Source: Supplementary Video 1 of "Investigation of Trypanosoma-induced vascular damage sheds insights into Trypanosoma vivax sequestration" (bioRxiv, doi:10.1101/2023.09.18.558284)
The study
The authors infect C57BL/6 mice with one of three African trypanosome species (T. brucei, T. congolense or T. vivax) and use intravital microscopy to compare how the parasites are distributed in organs, how they behave around blood vessels, and what happens to the vessels.

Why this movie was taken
It shows the brain vasculature of a mouse infected with T. vivax (strain Y486), filmed live through a glass window under anaesthesia on a spinning disc confocal microscope. Before imaging, the mouse was injected with 70 kDa FITC-Dextran, which marks the blood space and outlines parasite bodies by contrast, and Hoechst 33342, which stains DNA, including parasite nuclei and kinetoplasts. The colours are not explained; the purple-to-yellow signal is probably FITC-Dextran and the cyan-blue probably Hoechst. Single panel. Images were taken at 5 per second; this file has 10 frames. No clock or scale bar is printed, and the day of infection is not stated.

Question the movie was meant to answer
Where are T. vivax parasites in the brain vasculature, and how do they move or behave there?

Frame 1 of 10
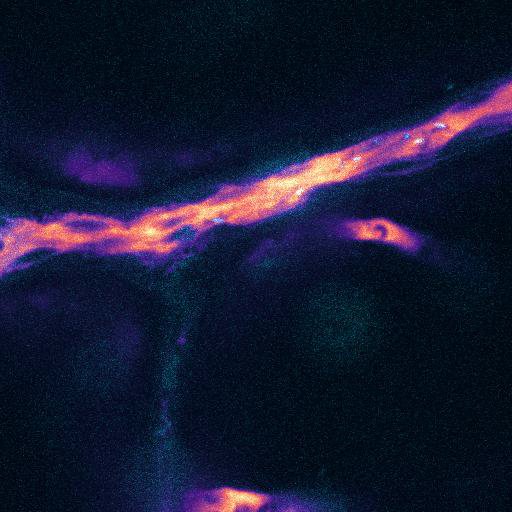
The system is the brain's blood supply in a mouse carrying *Trypanosoma vivax*. Brain endothelial cells, sealed by tight junctions, normally keep large molecules in the blood, so 70 kDa FITC-Dextran should fill the plasma while cells that exclude it appear as dark silhouettes. Hoechst adds DNA: a trypanosome carries a nucleus and a compact kinetoplast, the mitochondrial DNA near the base of its flagellum, whereas mouse red cells carry none. Each parasite swims by beating its flagellum, but flow may carry or shear it; the movie asks whether parasites drift, swim or hold onto the wall.

At this moment the main vessel contains plasma, and the dextran ends fairly sharply at its borders, so there is no obvious gross leak. The plasma is streaked by elongated dark bodies, which could be trypanosomes, red cells or both. Small Hoechst-positive spots, probably parasite nuclei or kinetoplasts, are scattered along the lumen: a cluster far from the side branch, one or two between, and one against the vessel margin close to the branch. A larger oval void with weak Hoechst signal near that branch could be a leukocyte. The branch holds almost no dextran, so it may be poorly perfused or out of focus. In a nearby small vessel, a curled dark profile shows no Hoechst spot, so it could be a bent trypanosome or a deformed red cell. One frame cannot establish movement or attachment.

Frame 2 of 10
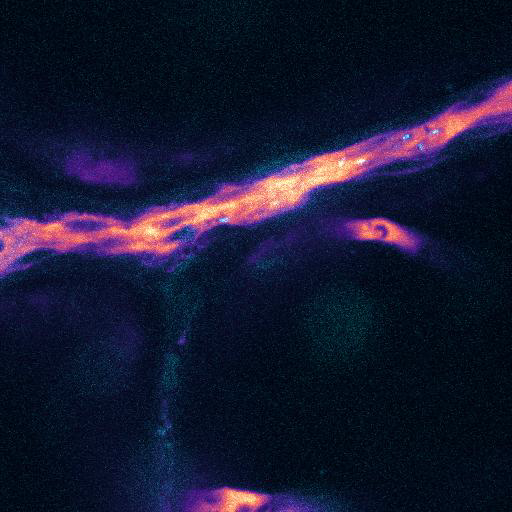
Several probable parasites are staying in the same stretch of the main vessel while shifting locally, rather than being swept through together. Over about 0.2 s, one Hoechst-positive spot holds its place while its neighbours appear to move short distances in different directions, though matching such similar spots between frames is uncertain. Movement of the whole tissue would shift them all together. One spot now lies beside a small dark profile, which supports a DNA-containing parasite body that excludes dextran. Blood in healthy brain vessels of this size usually moves fast enough to carry free cells far in this time, so these parasites may be held at or near the wall while their flagella beat; locally slow flow could also explain it. Another spot, further along the lumen, is lost from its position, having moved or left focus.

The curled profile in the small vessel and the possible leukocyte near the branch barely change, suggesting that both are retained, at least briefly. The dextran border shows no new leak.

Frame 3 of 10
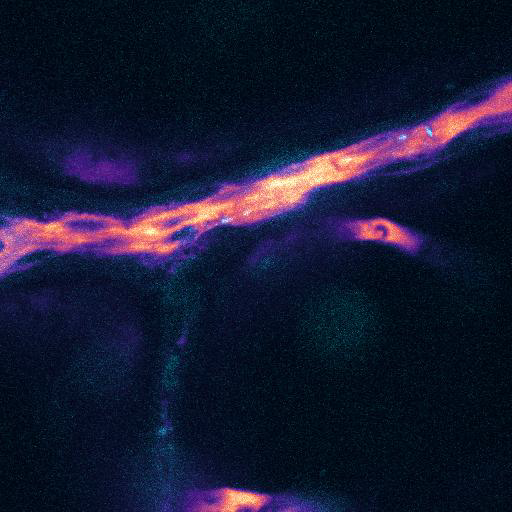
At least some of the parasites are moving without travelling along the vessel, which fits flagella beating in cells that are held, probably at or near the endothelium. Within the main vessel's cluster, two Hoechst-positive spots remain close to their former positions after about 0.2 s. One of these, if it is the same cell, has turned from lying roughly along the vessel to lying obliquely across it. Pure drift would more likely carry it downstream, although tumbling in slow plasma could look similar. Another spot, at the vessel margin near the branch, barely shifts, the best candidate so far for wall attachment.

Other parasites are more changeable: the third spot of the cluster is gone, and further along a pair of spots gives way to a short, curved dark profile beside bright signal, probably a trypanosome body bending into focus. A new spot near the marginal one could be an arrival or a change of depth.

The curled cell in the small vessel stays put, with only a slight change in its curve.

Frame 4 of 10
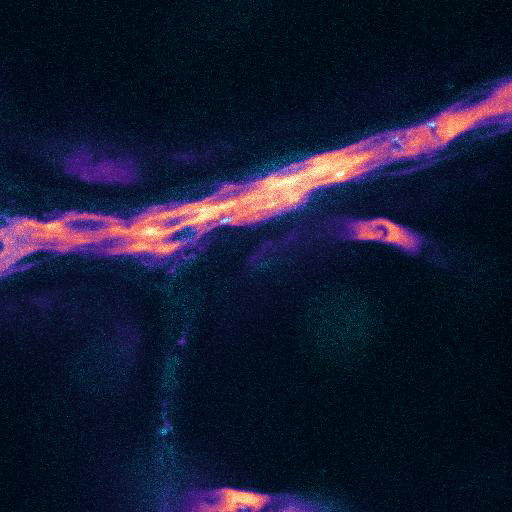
The two parasites in the main vessel's cluster are still beating or bending in place, and each now shows more of its body. Over about 0.2 s their Hoechst-positive spots shift only slightly and in roughly opposite directions along the vessel, one also moving closer to the wall. Each spot now adjoins a dark, dextran-excluding profile, one of them reaching across the lumen. This strengthens their identity as trypanosomes, and plasma flow alone would be unlikely to move them apart like this. Probably part of each cell is held at the endothelium while the flagellum swings the rest, although no contact point is resolved.

The marginal parasite near the branch again holds its position, strengthening the case for attachment. The newer spot beside it has gone, so that cell was probably passing through or changing depth. Further along, the curved profile gives way to a Hoechst-positive spot nearer the opposite margin, either the same cell turning or another arriving.

The curled cell in the small vessel stays put, its loop slightly more open, consistent with slow flexing.

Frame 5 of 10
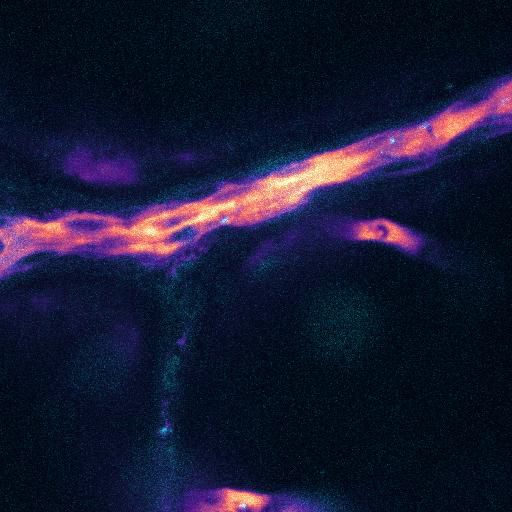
The two clustered parasites are still being retained while their bodies change posture. Over about 0.2 s both Hoechst-positive spots shift slightly along the vessel toward the branch. Because they move the same way this time, a small push from plasma flow is as plausible as flagellar beating. The marginal parasite and the curled cell hardly move, so the whole tissue has not shifted. One cell's dextran-excluding profile shortens beside its spot; the other's largely disappears, leaving a compact bright spot with a fainter one nearby. Both changes fit bodies swinging out of the focal plane, and the paired spots could be one cell's nucleus and kinetoplast, or two cells.

Other parasites are less settled: the spot further along toward the branch is gone, a faint one appears near the vessel's far end, and another brightens in the separate vessel at the edge of the field, beside a dark body. Arrival and refocusing cannot be told apart. The marginal parasite has now kept its place across several frames, favouring attachment to the endothelium.

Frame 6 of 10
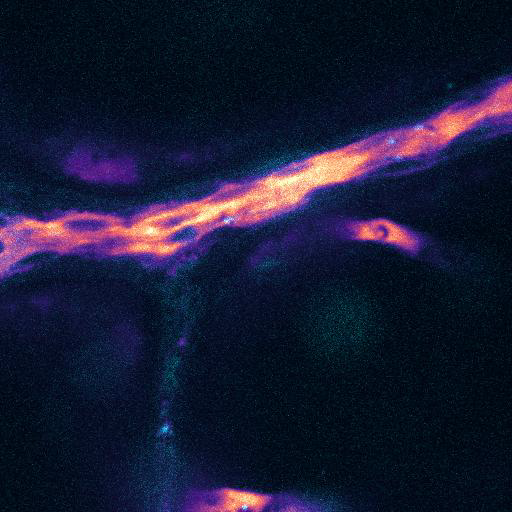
The clustered parasites are still being retained, and at least one is swinging its body around rather than drifting. Over about 0.2 s the Hoechst-positive spot nearest the wall shifts a short way toward the branch and stretches along the vessel. The dextran-excluding profile beside it, which had reached into the lumen, fades and lies more nearly along the wall. Its neighbour stays in place, so a push of plasma along this stretch is a poor explanation; a beating flagellum turning a partly held cell fits better.

A third spot now appears near the opposite margin as the fainter one nearby is lost. This could be one mobile cell crossing the lumen or two cells changing depth, which weakens the idea that the fainter spot was its neighbour's kinetoplast.

The marginal parasite slides slightly away from the branch, opposite to the cluster cell, suggesting a loose tether or slow crawling along the endothelium. The curled cell remains in place, and the far-end spot is lost.

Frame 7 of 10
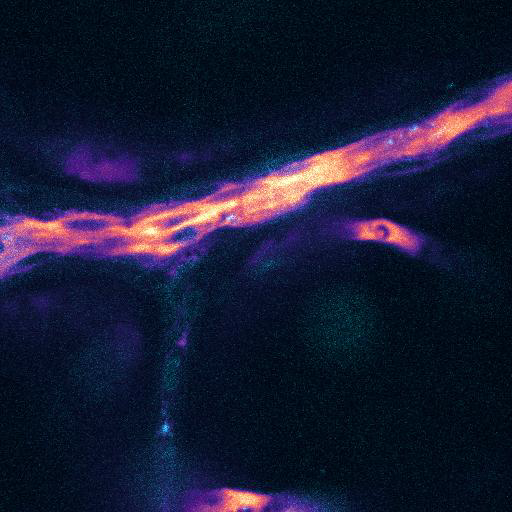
The cluster parasite nearest the wall is now creeping rather than only swinging in place. Its Hoechst-positive spot shifts a short way toward the branch, as it did in the last two intervals, while its neighbour moves the same way by only about a third as much. A shared push from plasma would probably carry the neighbour, which lies farther from the wall, at least as far, so slow flagellum-driven progress or a dragged tether fits better. A faint spot now lies between them, perhaps the kinetoplast of one cell or another parasite just in focus.

The third spot near the opposite margin has gone, so that cell was more mobile or moved in depth. The dextran-bright plasma between the cluster and the branch also breaks up where it meets the cluster, suggesting that dextran-excluding cells or bodies there have rearranged.

The marginal parasite takes a second small step away from the branch and slightly off the wall, opposite to the cluster cells. Local movement by the parasite explains this better than one plasma stream, and any hold on the wall must be loose. The curled cell stays lodged with little change in its curve. The dark oval bodies near the branch are equally steady, so they too are probably retained cells. Dextran shows no new leak.

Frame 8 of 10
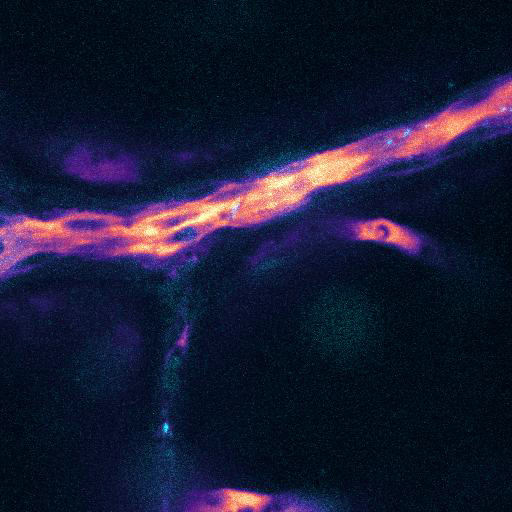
The marginal parasite near the branch is swinging off the wall, its third successive step away from the branch. Over about 0.2 s its Hoechst-positive signal turns from lying along the wall to a streak across the vessel and moves inward, roughly doubling its distance from the wall, while the dextran-excluding profile beside it barely moves. If both belong to one cell, flagellar beating may be pivoting its free part around a held end. If they are two cells, a motile parasite is leaving the wall beside a stationary one; this frame cannot separate the two.

In the cluster, the wall-side parasite again creeps toward the branch as its neighbour stays put, so slow crawling, swimming or a dragged tether remains more likely than shared flow. The faint spot between them is lost, while small spots appear behind the wall-side cell and at the vessel's far end; arrival and refocusing remain unresolved.

The dextran-bright plasma changes shape between cluster and branch, so dextran-excluding cells there are still rearranging. A thin dextran strand lengthens within the branch, perhaps plasma threading between retained cells, beside a Hoechst-positive spot farther along that stays in place and brightens. The curled cell remains lodged.

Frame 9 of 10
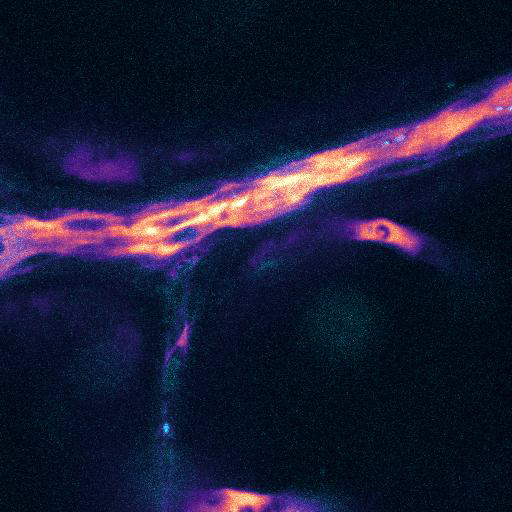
The parasite that had been at the margin has probably left the wall and now lies near the middle of the lumen, so firm tethering is no longer the best reading. Its Hoechst-positive streak is gone from its place after about 0.2 s, but a compact Hoechst-positive spot now lies a short step farther inward and away from the branch, within dextran-bright plasma that partly hides it. That continues its path over the last three intervals, against the direction in which the cluster cells move, so its own flagellar swimming is more likely than drift; an exchange of two cells cannot be excluded. The small dextran-excluding profile stays behind, rounder and without DNA signal of its own. It may be a separate retained cell, although an extended parasite still held at one end is possible.

In the cluster, the wall-side parasite continues toward the branch and closes on its neighbour, which shifts only slightly the same way. It has also come off the wall, to about its neighbour's depth in the lumen, which weakens crawling along the endothelium and favours slow swimming or a long tether. The small spot behind it is lost, but the far-end signal persists.

The curled cell and the branch's Hoechst-positive spot stay fixed, while the dextran strand in the branch brightens further. Dextran shows no new leak.

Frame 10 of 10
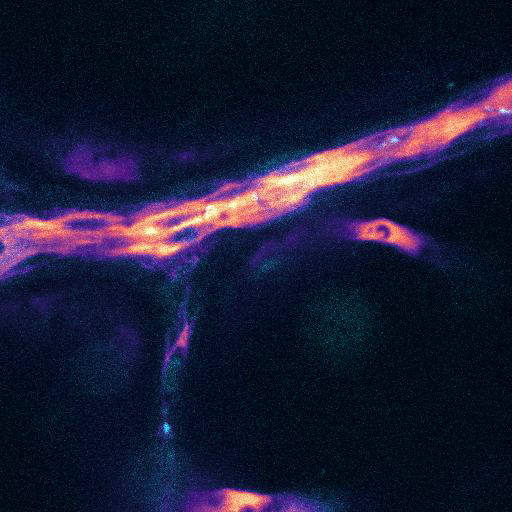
The parasite that left the margin probably keeps moving through the lumen, away from the branch. After about 0.2 s a Hoechst-positive spot lies another step in that direction, now with a short dextran-excluding profile beside it, as expected of a trypanosome body coming into focus. The dextran-bright plasma around its last position breaks up as well. Spot matching is still probable rather than certain, but a cell moving opposite to the cluster parasites is hard to explain by one plasma stream. The round dextran-excluding profile stays at the old site, still without DNA signal, so it is more likely a separate retained cell. On its branch side, a weak Hoechst-positive spot at the edge of bright plasma may be another parasite arriving or coming into focus.

In the cluster, the wall-side parasite probably makes another short step toward the branch while its neighbour dims, though matching them is less certain now that they are so close. The far-end signal, the curled cell and the branch's Hoechst-positive spot all stay, and dextran brightens further within the branch.

Across about 1.8 s, several parasites remained in the vessels while moving locally, some at the wall only for a time. Brief or loose attachment to endothelium fits, but so does slow swimming in slow plasma, since no contact point was resolved. Dextran showed no gross leak.

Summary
Brain endothelium confines 70 kDa FITC-Dextran to plasma, where cells show as dark voids and Hoechst spots mark probable *T. vivax* nuclei or kinetoplasts. Over about 1.8 s, several parasites in the main vessel stayed in view and moved locally instead of being swept away. In the cluster, one parasite appeared to turn by 0.4 s. From about 0.6 to 1.8 s its wall-side member moved toward the branch by a little more than one vessel width, leaving the wall by 1.6 s, while its neighbour moved the same way about a third as far. The marginal parasite held its place from 0.2 to 0.8 s, crept away from the branch until 1.2 s, swung inward at 1.4 s, and probably reached the mid-lumen at 1.6 s and moved on at 1.8 s, leaving a round dextran-excluding profile behind. Other spots came and went, by travel or change of focus. Large oval cells near the branch and the curled profile in the small vessel barely moved. Dextran entered more of the branch from about 1.2 s, with no gross leak.

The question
The movie answers partly. Probable parasites lie inside the main vessel, both within the lumen and along its margins, and probably in the branch, where a Hoechst-positive spot persists. Their movement is mostly local: turning or bending (frames 3 to 4), unequal creeping toward the branch (frames 5 to 10), and one parasite moving off the margin in the opposite direction (frames 6 to 10). Opposite directions in one vessel argue for the parasites' own motility rather than one plasma stream. Frames 2 to 5 best support retention at the margin, but it was brief. In a brain study of *T. congolense*, parasites were called sequestered only if they did not displace throughout a recording, though their bodies often moved (PMC9307270); neither of these two parasites clearly meets that standard here. *T. vivax* swims at about 30 to 40 µm per second on average in mouse blood (PMC4752354), so slow swimming in slow plasma is a real alternative to loose attachment. No contact point is resolved, flow was not measured, no scale is given and spots cannot always be matched between frames. No parasite was clearly seen outside vessels; 1.8 s in one plane cannot exclude it.

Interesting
1. The branch gains dextran: a dot at first, a strand by 1.4 s, then plasma outlining an oval, weakly Hoechst-positive body at 1.8 s, with roughly a threefold rise in signal. Plasma may be re-entering a vessel partly plugged by a retained leukocyte. The dextran gain is fairly certain, the plug a guess. The branch's Hoechst spot also brightens, starting earlier, so a slow focus shift is a serious alternative. Longer z-stacks with labelled leukocytes and red cells would test it.

2. The oval voids in the main vessel stay fixed while parasites move nearby. One, with weak Hoechst signal, could be an adherent leukocyte or a bulging endothelial nucleus, so these cells may narrow the lumen. Their stability is clear, their identity uncertain. CD45 and CD31 labelling, with bead tracking of flow, would separate these options.

3. The curled cell nearly keeps its shape and shows no Hoechst spot in any frame, which weakens its reading as a trypanosome; it could be a deformed red cell or a parasite with its DNA out of focus. Confidence is low. Fluorescent parasites and a red-cell label would decide.

